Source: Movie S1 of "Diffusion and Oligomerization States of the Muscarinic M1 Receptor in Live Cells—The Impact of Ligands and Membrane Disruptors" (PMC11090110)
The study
The authors use single-molecule fluorescence to follow the muscarinic M1 receptor, a G protein-coupled receptor, in the plasma membrane of live Flp-In T-REx 293 cells, and test how ligands and membrane-disrupting compounds affect its movement and assembly.

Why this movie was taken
It is an example of raw data for single-particle tracking. Halo-M1 receptor, expressed under doxycycline control, is labelled at the cell surface with the cell-impermeable dye JF635i-HTL and imaged by TIRF at the bottom membrane. Bright spots are detected particles attributed to labelled receptors; the colour scale appears to show intensity. Overlaid lines appear to be TrackMate trajectories; in a paper figure, track colour runs blue to red with increasing mean-square displacement, probably also here. No treatment is stated. Single panel; TIRF movies of live cells were typically taken at 10 frames per second, but no clock is printed. Scale bar 5 µm.

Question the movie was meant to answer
Can individual labelled receptors be detected and followed at this density, and how does each one move over time?

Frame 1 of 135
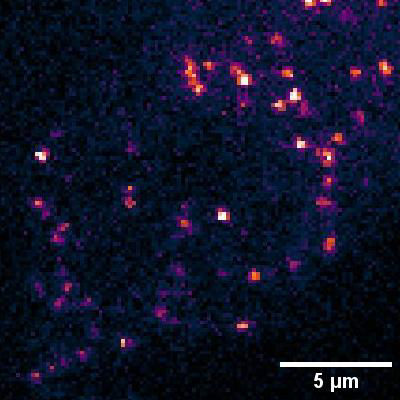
Muscarinic M1 receptors sit in the plasma membrane pressed against the coverslip, where each seven-helix protein can drift sideways through the lipid bilayer. In other work, acetylcholine binding makes M1 activate Gq/11, which turns on phospholipase C and raises cytosolic calcium. How far a receptor wanders, and whether it pairs with others, probably affects which partners it meets: the membrane skeleton, lipid domains, clathrin-coated pits and other receptors can all slow it. Doxycycline sets how much Halo-M1 the cell makes, and because the dye cannot cross the membrane, the signal should come mainly from receptors exposed at the surface when labelled.

Now the receptors are sparse enough that many stand alone as compact spots, the condition tracking needs. They are spread unevenly: several crowd or merge into elongated groups in the upper part of the field, others line up in strings that may follow cell margins, and wide stretches between hold few. The spots differ greatly in brightness. The brightest could be dimers or small clusters, but two unrelated receptors closer than the resolution limit, or uneven TIRF illumination, would look the same. A single frame cannot tell mobile from trapped receptors; no trajectories are drawn yet.

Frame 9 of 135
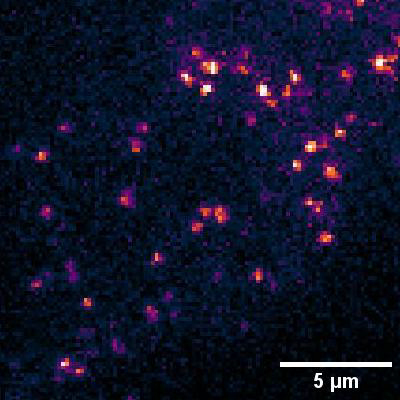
M1 receptors are probably moving by thermal diffusion through the bilayer, and they do not all move alike. Over these eight frame steps, about 0.8 s if filming ran at 10 frames per second, one isolated receptor spot at the far left holds its place to within a few tenths of a micrometre while its brightness flickers up and down, and another near the lower edge of the populated membrane barely shifts. Their neighbours rearrange from frame to frame. Tethering, a clathrin-coated pit or simply slow diffusion could hold the still ones; dye flicker or camera noise on a dim spot could explain the uneven brightness, which shows no steady loss.

Receptors also meet and part. Near the middle, a spot appears to approach a slow one, overlap it and separate again; in the upper crowd, elongated groups resolve into distinct spots. These could be short-lived pairs or chance crossings below the resolution limit. The string on the right has partly broken up, so some of its alignment was probably coincidence.

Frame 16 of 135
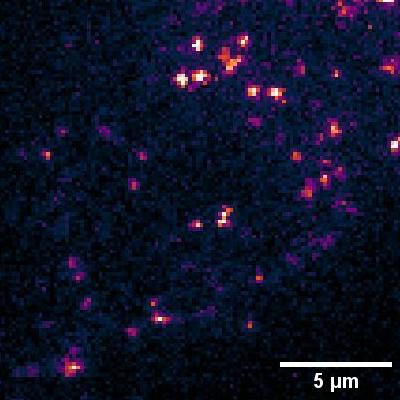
M1 receptors keep showing two kinds of behaviour side by side, which makes lasting confinement of some of them more likely. Three stand almost still through all seven frame steps, wandering no more than about 0.2 µm: one near the middle and two lower down. Beside the middle one, receptors shift and overlap within a few frames. Because slow and mobile receptors share the same patch of membrane, a local hold such as the cytoskeleton, a coated pit or a larger assembly is a better guess than uniformly viscous lipid.

In the upper crowd, two bright receptor spots merge for several frames, then end about 1 µm apart. A third passes close by, so their identities may have swapped; this could be a brief dimer or a chance crossing. The still receptor at the far left fades out and reappears almost in place, which favours dye blinking over loss, though a newcomer is possible. Faint smears elsewhere are probably fast receptors blurred during the exposure.

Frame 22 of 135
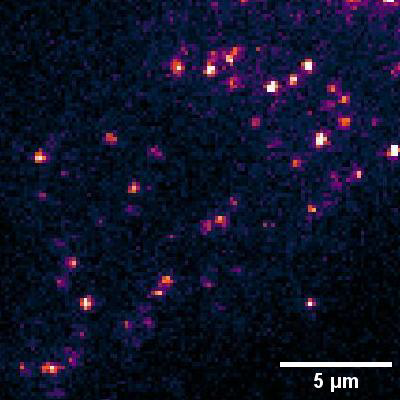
M1 receptors now appear to change mobility in mid-view, not only to differ from one another. On the right, a faint, elongated smear, probably a receptor blurred by its own motion, gathers over two or three frames into a compact bright spot that then barely moves. It may have been caught by a local hold, or a second receptor may have joined it; brightness alone cannot say.

The still receptor near the middle keeps its place within about 0.2 µm, as does one at the lower left, which brightens without moving. A neighbour creeps toward the middle one, closing from roughly 1.2 to 0.6 µm without merging; such slow, short travel could be chance diffusion.

Near the right margin, a spot swells and brightens, then largely vanishes within one frame step. Separation of overlapping receptors, dye blinking or bleaching fits this abrupt loss; internalization is possible but not shown.

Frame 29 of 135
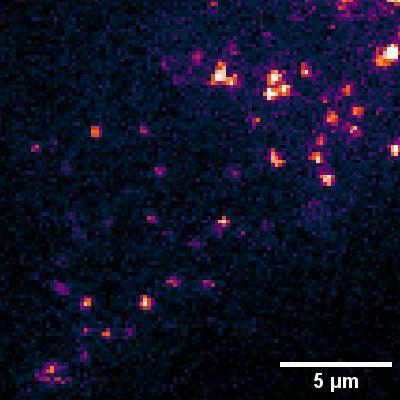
M1 receptors that drift near one another now drift apart, without having come close enough to test binding. The neighbour that crept up to the still M1 receptor near the middle moves away from it, from about 0.7 to 1.6 µm, while the still one keeps its place; at no point were they nearer than about half a micrometre, far beyond molecular contact, so this parting says only that proximity passes. Holding can also end: the compact spot on the right stays put for a few frames, dims and elongates, then gives way to several separate spots up to about 1 µm apart. A trapped receptor may have been released or overlapping ones dispersed; in that crowd, identities cannot be followed securely. The receptors at the right margin and lower left stay fixed.

At the upper right margin, signal builds at one place over about five frames until it outshines most other spots, and a second spot then adjoins it. Receptors may be collecting there, or a vesicle carrying labelled receptors may have entered the TIRF layer; intensity cannot separate these. In the upper crowd, three receptors converge but remain resolvable, so this is proximity, not demonstrated oligomerization.

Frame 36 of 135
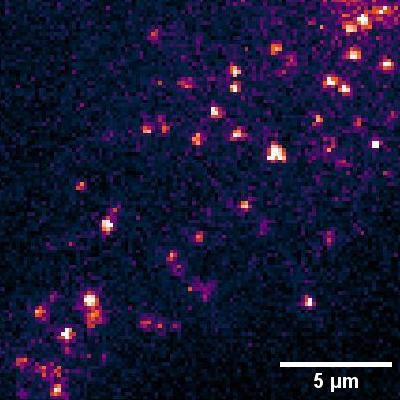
M1 receptors in the upper crowd keep meeting and parting up to frame 35. Three close receptors fuse into one bright patch, resolve within a frame, merge again, then spread into about four spots roughly 0.8–1 µm apart. This repeated crossing fits chance encounters, or associations lasting only a few tenths of a second, better than a stable oligomer. Meanwhile the receptors near the middle and at the right margin hold their places, though the middle one dims and flickers, and the bright upper-right signal persists, arguing against a vesicle only briefly touching the membrane.

At frame 36 nearly the whole pattern is replaced in one step, including the fixed receptors. In other work M1 receptors in CHO cells diffuse at about 0.1 µm²/s (PMC3605596), a few tenths of a micrometre per frame, so diffusion cannot explain this. The movie has cut to another moment, probably of the same field, because the receptor-poor membrane at the upper left and lower right stays where it was. How much time separates the two stretches cannot be read here, so receptors cannot be linked across the cut and their mobility must be judged afresh.

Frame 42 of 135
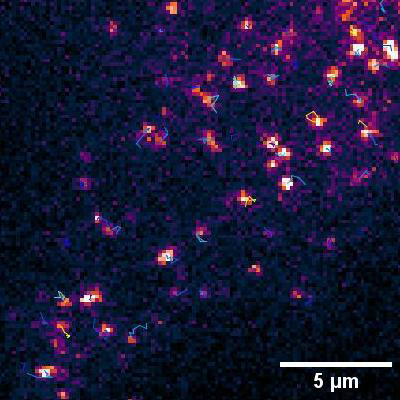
M1 receptors in this recording also diffuse by random, backtracking steps. Trajectories now grow from near frame 36 with no earlier history, which supports the cut. One receptor right of centre wanders about half a micrometre and loops back almost to its start, as Brownian motion or confinement would allow. Another, just below the central bright patch, shifts about 0.7 µm in two frame steps, then slows to small steps as it brightens; a local hold or a joining receptor could do this, and less motion blur would also sharpen it. The bright receptor at the lower left moves no more than about 0.25 µm, so slow ones exist here too.

The central bright patch resolves into two, then three spots up to 0.8 µm apart, so it was at least partly overlapping receptors. Above it, two receptors merge and leave one compact spot; dimerization, bleaching or departure of one all fit. An isolated receptor at the lower right holds for three frames, then vanishes in one step, probably blinking or bleaching.

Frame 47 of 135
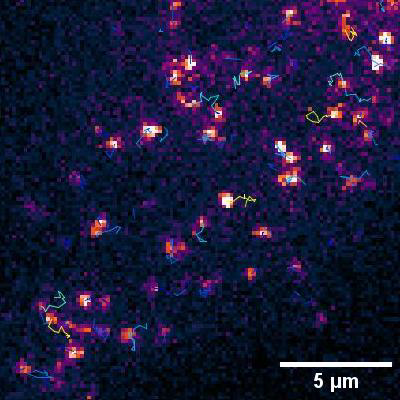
M1 receptors go on mixing by diffusion, with holds and releases of different lengths. The receptor that had looped back right of centre now strays about 0.8 µm away, so that loop no longer suggests confinement; random turning is enough. Another, near the middle, jitters within about 0.2 µm for three frame steps, then shifts roughly 0.5 µm in one step, as if leaving a brief trap, though a chance run of small steps would look similar. Close by, a bright receptor hardly moves although its signal dips and recovers, so its flicker need not mean a change in mobility.

Below the centre, a mobile receptor closes in on a slow one until the two overlap; whether they bind is unresolved. At the lower left, an elongated signal splits into two receptors about 0.9 µm apart. Elsewhere, a bright spot fades to a smear in one step: one of several dyes may have bleached or blinked, or the receptor may have sped up and blurred.

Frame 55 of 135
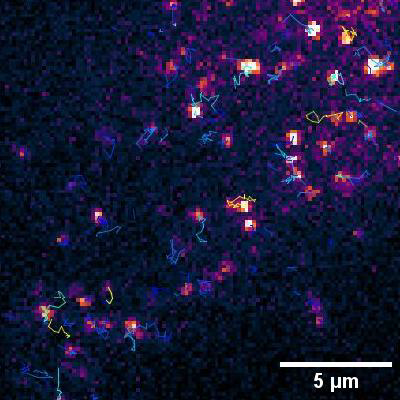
M1 receptors continue to alternate between near-stillness and travel. The bright receptor near the middle stays within about 0.2 µm for four frame steps, then moves roughly 0.6–0.7 µm back along its earlier path by frame 55. A temporary hold by the membrane skeleton could produce this pause and return, but so could ordinary random walking. A second receptor approaches it, closing from about 2 to 0.9 µm and brightening, yet the two remain distinct.

Above them, two receptors about 1 µm apart draw together, overlap at frames 51–52, then give way to two spots about 0.9 µm apart by frame 54. One may be a third receptor that was nearby, so separation after a brief dimer is unproven. The crowd right of centre loosens into a string, where identities remain insecure.

Left of the upper group, a bright receptor fades over two or three frames with little movement, and a faint spot remains in its place. Dye blinking, bleaching of one of several dyes or partial loss from the TIRF layer would all fit. The overlapping pair below centre also disappears, leaving its binding unresolved.

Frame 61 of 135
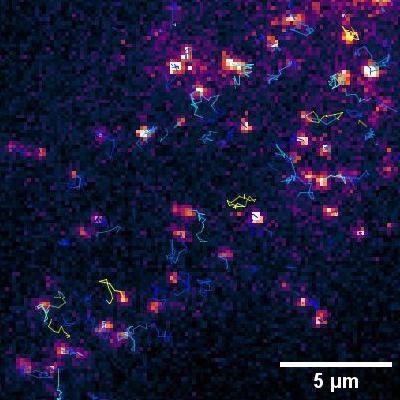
M1 receptors again show close approach without demonstrated binding. Near the middle, the receptor that had travelled back stays about 0.8–0.9 µm from its neighbour through frame 58, then disappears in one step. The neighbour nearly fades out as well, but a bright spot reappears about half a micrometre from where the neighbour stood at frame 55. Dye blinking fits best; bleaching of the first receptor, or its merging with the second while both were dim, is also possible. Left of the upper group, the receptor that had faded brightens again at frames 60–61 within about 0.4 µm of its old place, which makes blinking the better reading there, unless a newcomer took the site.

Pauses and steps alternate in better isolated receptors. One right of centre holds within about 0.2 µm for five frame steps, then shifts roughly 0.35 µm; another above the middle makes small steps, then moves about 0.5 µm at once. Brief tethering or crossing a membrane-skeleton barrier could do this, as could chance.

In the upper left of the crowd, signals brighten over frames 59–61 into adjacent spots, while a mobile receptor shifts toward them. Receptors may be converging, but intensity cannot reveal their oligomeric state.

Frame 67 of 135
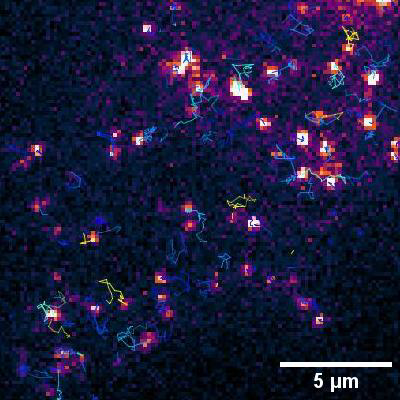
Held and mobile M1 receptors still share this membrane. At the lower right, two receptors about 1 µm apart both stay within roughly 0.2 µm for all six frame steps. The outer one has kept the same place since it appeared at frame 47, within about 0.1 µm, which is too long and too tight for a slow run of free diffusion; tethering, a coated pit or confinement in a thin cell process could hold it. The inner one could still be a chance pause. The bright receptor near the middle dims sharply at frame 62, then recovers while staying within about 0.3 µm. This supports blinking as the cause of its earlier flicker. A mobile receptor farther up also nearly vanishes at frame 64, reappears almost in place and drifts on, so fading need not mean leaving the surface.

In the upper group, an elongated signal resolves into two spots about 0.7–0.8 µm apart by frame 65, then fuses into a very bright patch by frame 67. Renewed overlap fits either a re-encounter or brief association. In the crowd right of centre, receptors converge into a continuous column at frames 65–66, then largely separate by frame 67, again favouring transient proximity over a stable cluster. One slow receptor beside that column keeps its place throughout.

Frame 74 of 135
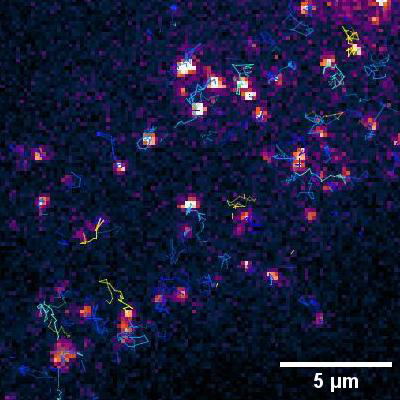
M1 receptors now show that staying close is not the same as sticking. In the upper group, the fused patch opens into two spots about 0.8 µm apart by frame 69, then they remain roughly 0.5–0.6 µm apart from frames 71 to 74. Two receptors held in the same small membrane region could do this, as could chance slow diffusion; a tight dimer would not resolve. Beside them, an elongated signal separates into two receptors about 1.4 µm apart.

The slow receptor beside the column keeps its place through frame 69, but that site is empty by frame 71 while signal gathers about half a micrometre away, so its hold may have ended, though identities are insecure. At the lower left, a receptor travels roughly 1 µm to a slower neighbour and their signals blend into a broad patch, with binding unresolved. Of the two held receptors at the lower right, one disappears and the other dims almost in place, favouring bleaching or blinking over release.

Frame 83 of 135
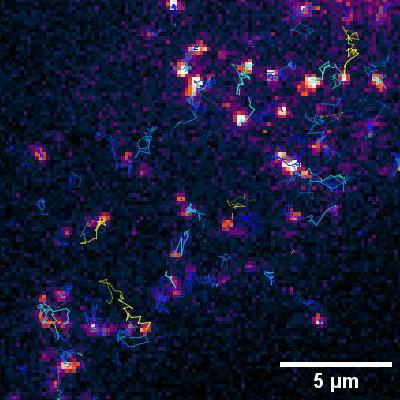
M1 receptors that had stayed close in the upper group now separate. The pair about 0.6 µm apart opens to roughly 1.3 µm by frame 79 and 2.3 µm by frame 83, which weakens my suggestion that a shared membrane region held them. Nearby, a receptor whose track had knotted over a small area stays there through frame 77, then travels more than 1 µm by frame 83. It probably escaped a temporary hold, though a run of small random steps could look the same.

Right of centre, receptors gather into a bright, elongated group about 1 µm long from frame 79. Its shape suggests overlapping neighbours rather than one compact oligomer.

At the lower right, the held receptor brightens again in place, and a spot returns close to its lost neighbour's site at frames 77–81, strongest at frame 80, before vanishing. This favours blinking over my earlier alternative of bleaching, although a newcomer is possible. The receptor near the left edge also flickers without moving away.

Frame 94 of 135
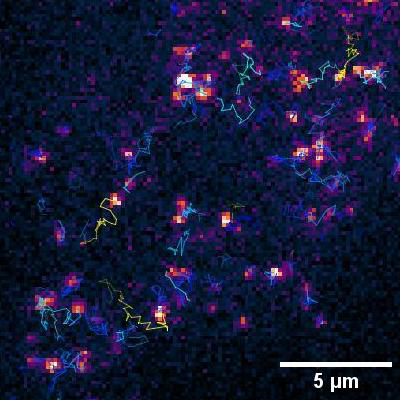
M1 receptors now show a move between two apparent stopping places. The upper-right receptor that left its small knotted area before frame 83 settles about 1.2 µm away and stays within roughly 0.2–0.3 µm through frame 94. Hopping between membrane-skeleton compartments or successive tethering sites would produce this, but a chance run of small steps remains possible. At the left, another receptor does the reverse: it lingers through frame 87, then wanders off, ending just under 1 µm away.

The elongated group right of centre breaks within two to four frame steps into spots about 0.6–0.9 µm apart, supporting overlapping neighbours rather than a lasting oligomer. In the upper membrane, a mobile receptor drifts about 1.4 µm toward the crowd by frame 92. A very bright patch has formed there by frame 94, but whether that receptor joined it is insecure, because its own spot can no longer be told apart. At the lower right, the held receptor brightens once more at frame 86, then stays faint but in place, and a spot lights up again near its lost neighbour's site at frames 91–93. Blinking would explain both; fresh receptors arriving at the inner site would explain the second.

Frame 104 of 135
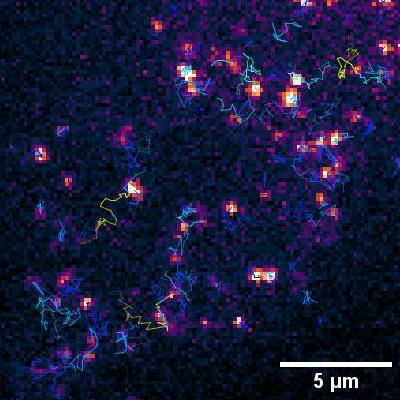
The M1 receptor at the upper right that had changed stopping places now leaves its second one. It stays near its small knotted area through frame 95, backtracks about 0.8 µm up its old path, then turns off and ends about 0.6 µm from that area by frame 101, lingering there until frame 104. Serial brief holds would give this pattern; unobstructed random walking can also. Left of the middle, another receptor drifts nearly 0.9 µm toward a fainter neighbour and brightens where the two probably overlap. At the lower right, the outer held receptor goes dark after frame 96, having kept its place for about 50 frames; bleaching or release would both fit.

In the upper right, two receptors stay about 0.8 µm apart until frame 101, then leave one bright spot through frame 104: they may have met or paired, or one was lost. The very bright patch of frame 94 opens into spots about 0.8 µm apart, so it was probably overlapping receptors.

From frame 101 the receptors take up exactly the positions they had in frames 1–4. The opening was therefore this part of the same recording shown without tracks, and frame 36 was the tracked recording's start. Encounters already described there are not new evidence when they return.

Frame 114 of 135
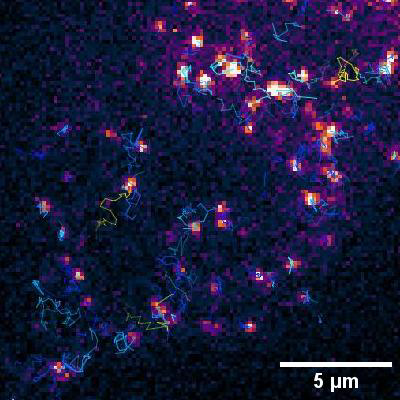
M1 receptors bunch up and disperse within a few frames, as they did in frames 4–14, which these frames repeat with tracks added. In the upper membrane, two bright receptors draw together from about 1.6 to 0.8 µm by frame 107. A single very bright patch stands there at frames 111–112, then becomes an elongated signal about 1 µm long by frame 114, which fits overlapping receptors better than one compact oligomer. Right of centre, a string of receptors opens into separate spots by frame 109, yet one receptor at its lower edge stays within about 0.3 µm as its neighbours reshuffle.

Left of the middle, the overlap I had inferred appears to resolve into two spots about 1 µm apart at frame 111, favouring a chance crossing over a lasting pair. The receptor at the upper right lingers after frame 104 and loops within roughly 1 µm, so its apparent hops may have been wandering in one region. At the left edge, a receptor holds its place through frame 112, then nearly vanishes by frame 114. The same fading at frames 13–14 was followed by its return almost in place, so this is probably blinking rather than bleaching.

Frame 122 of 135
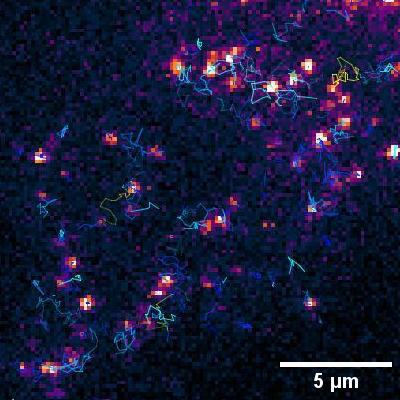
M1 receptors stay close for several frames, then part, so the encounter in the upper membrane is still transient. The elongated signal there tightens into one compact spot at frames 117–118, opens into two about 0.6 µm apart at frame 119, and reaches roughly 1.1 µm by frame 121. A brief dimer could last this long, but so could two slow receptors drifting through each other's resolution limit. A receptor from the left then moves into the vacated area.

Other receptors hold still as their brightness changes. At the lower left, one that was faint at frame 114 brightens and stays within about 0.2 µm from frame 117 to 122; another at the right margin brightens almost in place. Dye recovery or a second receptor joining could cause this. Near the upper left edge, a spot becomes bright around frame 118 and then barely moves, perhaps a blinking or newly trapped receptor. The looping upper-right receptor lingers within about 0.4 µm until frame 122, supporting wandering within one region.

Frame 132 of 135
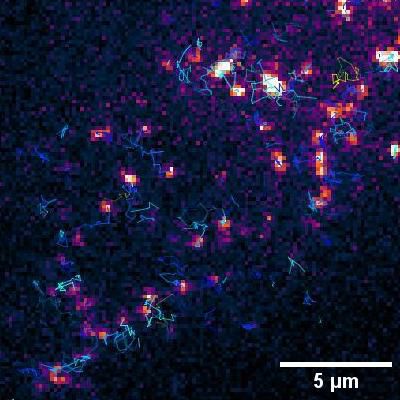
M1 receptors keep meeting by diffusion, and several crowd together at once in the upper membrane. Signal there dims around frame 127, then by frame 129 several close spots occupy the site; they blend into one very bright patch about 1 µm across at frame 130, open into two about 0.5 µm apart at frame 131, and blend again at frame 132. Such quick reopening favours overlapping receptors over a compact oligomer, though brief association is possible. These are the same encounters seen untracked at frames 27–32. At the upper right margin, signal also builds into a broad patch; recruitment, chance gathering or a vesicle entering the TIRF layer would fit.

Right of centre, receptors bunch at frame 127, loosen by frame 129, and two lower ones then close from about 1 µm into an elongated signal.

The right-margin receptor stays fixed. The lower-left one holds its place and dims at frames 131–132, and the lower-right one fades early; bleaching or blinking could explain both. The looping receptor's track stops growing around frame 125, so its apparent confinement can no longer be tested.

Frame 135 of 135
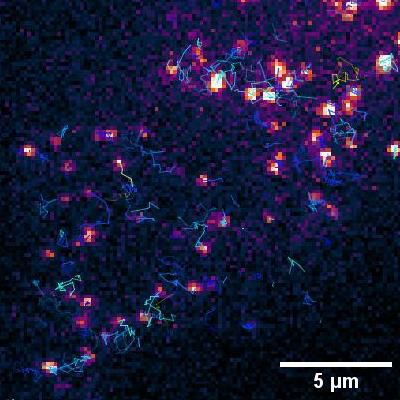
M1 receptors in the upper crowd disperse once more, so the very bright patch that kept fusing and reopening from frame 130 was mostly overlapping receptors. It loosens by frame 134 and by frame 135 leaves three spots about 0.7–1.2 µm apart, while a fourth receptor drifts roughly 0.6 µm in from the left. Brief binding inside the patch remains possible. Farther down, one elongated signal resolves into two receptors about 0.5–0.6 µm apart, whereas the two that closed right of centre become one compact spot, by overlap, pairing or loss of one.

Mobile and held receptors still coexist: one left of the middle travels about 0.8 µm in three frame steps, while the right-margin receptor stays put, as it has since about frame 116, and the lower-left one recovers its brightness in place, which points to blinking. The upper-right patch tightens but persists, which makes a passing vesicle less likely.

This dispersal is the one that ended the untracked opening, not a second example. Across the movie, isolated receptors can be followed with varied mobility, but in crowds identities, and therefore oligomers, remain unproven.

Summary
Halo-M1 receptors diffuse laterally in the plasma membrane. Most wander freely: at an assumed 10 frames per second, their typical step is about 0.2 µm and their mean-square displacement grows in proportion to time over 0.8 s, giving roughly 0.15 µm²/s, close to the 0.1 µm²/s reported for M1 in CHO cells (PMC3605596). This is a rough value, because links in crowds are insecure. A minority stay within about 0.1 µm for seconds: one at the lower right for about 50 frames (47–96), one at the lower left through frames 101–135.

In the upper crowd, receptors repeatedly merge and separate (67–69, 94–104, 111–121, 130–135), mostly consistent with unresolved overlap or short-lived association. Many signals fade or recover in place, suggesting blinking.

Frames 1–35 are the same receptor images as frames 101–135, shown without tracks. Frame 36 starts the tracked recording, 100 frames or about 10 s, of the same field. Matching events in the two stretches are one observation, not two.

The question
Partly answered. Isolated receptor spots can be detected and followed: frames 42–67 show receptors with small jitters beside others making half-micrometre steps, and the tracks at frames 104 and 135 range from tight knots to paths about 2 µm long. The movie therefore shows varied mobility directly. It does not show how every receptor moves. In the upper crowd and right of centre, crossings hide identities (frames 65–67, 94, 130–132), and blinking breaks or confuses tracks (58–61, 77–83). Merged spots do not establish oligomers; dopamine D2 receptors form resting dimers lasting only 68 ms (PMC5913388), less than one frame here. Pauses of four frames within 0.2 µm are expected in roughly one in ten free walks, so they are not evidence of trapping; holds lasting tens of frames are.

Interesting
First, the upper membrane repeatedly gathers and disperses receptors (frames 67, 94, 111, 130). It could be a region of transient trapping, or merely denser or better illuminated membrane. Confidence that gathering recurs is high; confidence in a special domain is low. Comparing encounters with density-matched simulations, and co-imaging actin and clathrin, would test this.

Second, some receptors are truly held. The outer lower-right one flickers in place from frame 47 until it goes dark after frame 96, and spots reappear about 0.8–1 µm from it at 36–38, 53–71, 77–81, 91–93 and 121–124. Both sites lie on a narrow extension beyond the receptor-rich area, perhaps a thin cell process; tethering or coated pits would also fit. Stillness is clear, its cause uncertain. Imaging a membrane dye and AP2 or clathrin alongside M1, with fixed-cell dye controls, would help.

Third, the upper-right receptor's stops and departures (77–104) may reflect hopping between membrane-skeleton compartments. Confidence is low, because it later loops within one region and free walks produce similar pauses. Faster imaging with a more stable dye, hidden Markov analysis and actin disruption could distinguish hopping from ordinary diffusion.

